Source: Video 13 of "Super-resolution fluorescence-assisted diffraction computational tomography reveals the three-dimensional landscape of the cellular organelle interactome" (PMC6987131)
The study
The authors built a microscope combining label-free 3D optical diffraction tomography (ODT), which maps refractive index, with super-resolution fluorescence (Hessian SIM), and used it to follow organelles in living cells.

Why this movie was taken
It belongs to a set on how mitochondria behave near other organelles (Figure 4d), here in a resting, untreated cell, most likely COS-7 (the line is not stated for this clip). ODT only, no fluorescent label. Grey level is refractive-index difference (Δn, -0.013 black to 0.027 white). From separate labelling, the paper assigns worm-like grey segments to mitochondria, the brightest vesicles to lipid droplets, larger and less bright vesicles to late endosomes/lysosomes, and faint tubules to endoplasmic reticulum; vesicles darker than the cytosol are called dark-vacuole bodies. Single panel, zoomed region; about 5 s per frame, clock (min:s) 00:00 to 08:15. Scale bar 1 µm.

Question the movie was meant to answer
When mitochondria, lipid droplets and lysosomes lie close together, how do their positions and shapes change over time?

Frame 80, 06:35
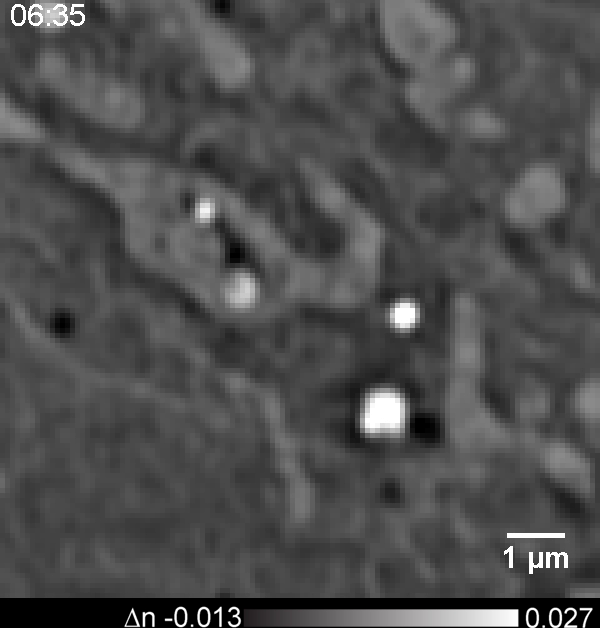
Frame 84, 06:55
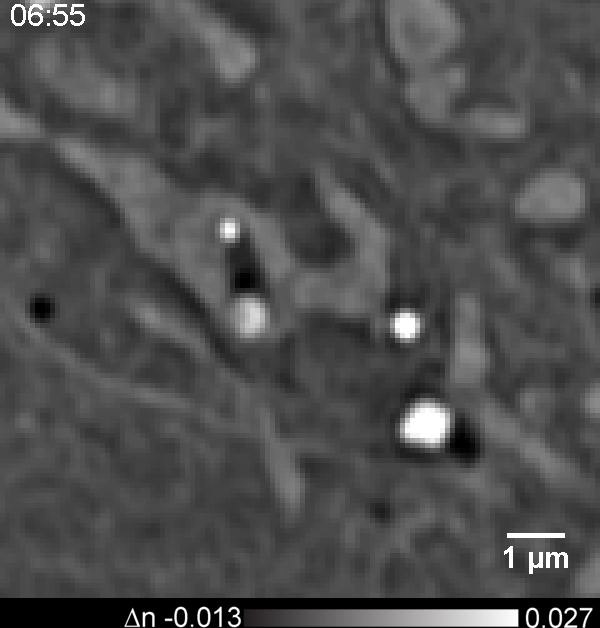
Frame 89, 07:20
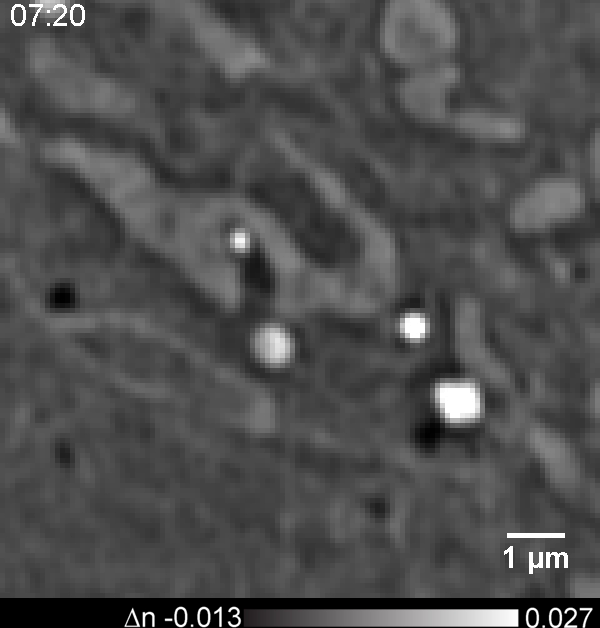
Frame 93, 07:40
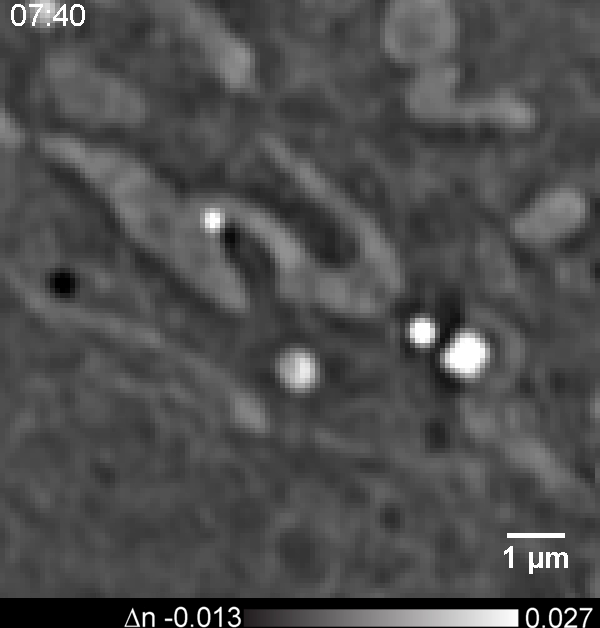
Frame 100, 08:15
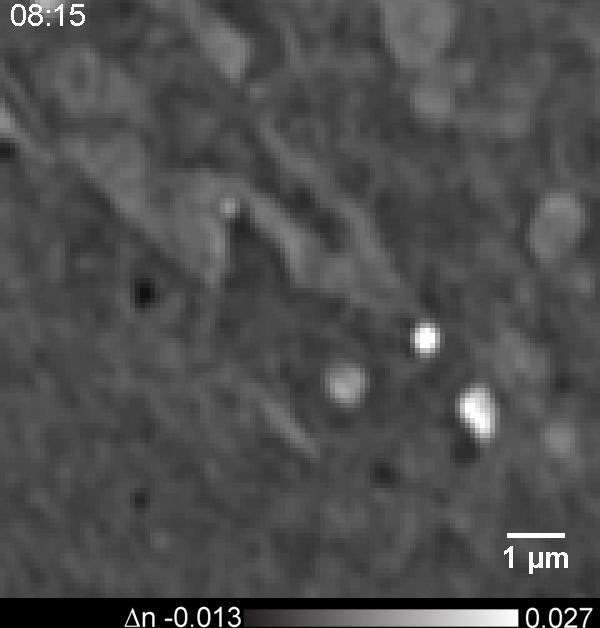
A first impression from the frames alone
The closed mitochondrial loop becomes an open fork as the possible lysosome leaves. Seen: until about 06:35 mitochondrial density surrounds the possible lysosome on all sides. By 06:55 the lysosome is pressed against the lower rim, and by 07:15 it lies outside. The rim does not reseal. From 07:15 to 07:45 a dark slit separates two lobes that now form an inverted V, joined only at the far apex. The notes recorded the exit but not this change in connectivity. It differs from the droplet-linked gaps because it stays open for at least 30 s while contrast is still good. Established: in other cells, lysosome contacts mark some mitochondrial fission sites. Inference: the rim may have divided at the lysosome contact, or been pushed apart as the lysosome moved out. Alternatively the loop was never sealed and two touching lobes parted.

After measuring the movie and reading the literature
Mitochondrial loop opens as a lysosome leaves
In one recorded event, a vesicle that may be a lysosome slips out of a loop of mitochondrion and the loop stays open afterwards, an event that the source paper already shows and discusses.

Whether membrane was cut, and whether the vesicle caused it, cannot be tested in this clip: it is one plane, unlabelled, and one event.

In this unlabelled cell, a vesicle of intermediate refractive index sits inside a mitochondrial outline. The first reader noted that the outline opens as the vesicle leaves. The pixels agree. Mitochondrial density lies beneath the vesicle until 06:50, thins at 06:55-07:00, and has been passed by 07:05; from 07:10 a dark channel separates two lobes. Measured clear of the vesicle's glare, the median rim reads 86-100 grey levels in 24 of 24 frames before exit and 66-72 in 6 of 6 frames with the vesicle free, against cytosol near 74. Image contrast is constant to 07:45, so the later loss of contrast does not explain the opening.

Other measurements are less firm. The weakest link joining the lobes beats its cytosol null in 11 of 19 frames before exit, or 4 of 19 with a larger mask, and in 0 of 9 frames from 85 to 93. In 3 of 24 frames a point on the rim was at cytosol level. The rim was therefore probably continuous but thin. I give about 50% to a rim that broke or drew back, 35% to touching lobes that parted, and the rest to out-of-plane movement or the vesicle's halo.

The bridge at the apex keeps mitochondrial brightness in 29 of 29 frames, so two separate mitochondria are not seen in this plane. A small droplet reached the slit between 05:10 and 05:20 while the band beside it stayed bright. The space was thus reachable from above or below, as the hole of a ring would be; this does not settle whether the rim was sealed. The vesicle is about 0.64 um wide, smaller than the paper's mean for labelled lysosomes, 1.77 um, so its identity is also inferred.

Neither of two other movies shows a lysosome leaving a loop; both show mitochondria deforming or opening around dark-vacuole bodies (by eye).

The source paper reports the event. Figure 4d is made from this clip, its outlines show enclosure and then an open notch, and the legend says the lysosome 'caused fission and then moved out'. Lysosomes at mitochondrial division sites are well established, at 43 of 73 divisions in COS-7. What is added is timing, and a caution that loop opening describes this plane better than fission. Interest is low.

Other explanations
1. Never sealed: touching or overlapping lobes parted, about 35%. For: the weak-link results above. Against: density under the vesicle in 24 of 24 frames.
A bright droplet lies outside at frame 63 and one appears at the band/slit at frame 64, inside at 65 (about 2.4 um in 5 s), while the band's ridge stays at 90 or more. So the space is reachable from above or below. This does not decide between the readings, because a true ring is also open through its hole; it only excludes a sealed chamber, unless the band broke and resealed within one frame. Whether it is the same droplet is not known.

2. Rim moved out of plane or focus changed, about 10%. Against: global contrast flat and adjacent lobes sharp to frame 94. The z-stack was not available.

3. The vesicle's dark halo hid the rim, about 5%. For: halo lowers the surround below cytosol (66-72 with the vesicle free). Against: the gap persists at frames 93-94 with the vesicle far off.

4. Complete division into two mitochondria: not supported in this plane, as the apex link reads 81-104 in 29 of 29 frames measured.

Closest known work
Nearest: PMC6987131 (source; passages and Fig. 4d opened): same event, same movie, same interpretation. What is left as new is only the timing, the rim measurements and the caution that the apex stays joined.

PMC8429648 (opened, passages): in COS-7 the ER marked 73/73 divisions and lysosomes 43/73, a late step. Same lysosome-division link; labelled, and not a loop opening.

PMC10336010 (opened, passages): hypoxic megamitochondria engulf lysosomes, which rupture inside. Shares a lysosome within a mitochondrial outline; opposite direction of movement.

PMC5670236 (opened, passages): SIM of lysosome-mitochondrion physical interactions; no exit from a loop in the passages read.

Wong et al. 2018 (RAB7 contacts and fission): not opened; known from its citation in PMC8429648.

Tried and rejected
The first rim measure began 22 px from the vesicle centre and picked up the vesicle's own edge: its central-arc readings stayed at 88-98 or more even when the vesicle was free. Replaced by a 28 px start. The centroid tracker in a check jittered; replaced by segmentation, which swapped objects for the droplet at frames 91-94, set by hand in a check. Back-tracking the vesicle at frames 54-59 failed and is not used. A check crashed and was rerun as 33. Focus change and splicing as the cause of the opening were rejected. My first reading of the droplet's entry as evidence for an unsealed rim was withdrawn, since a ring also has an open hole.

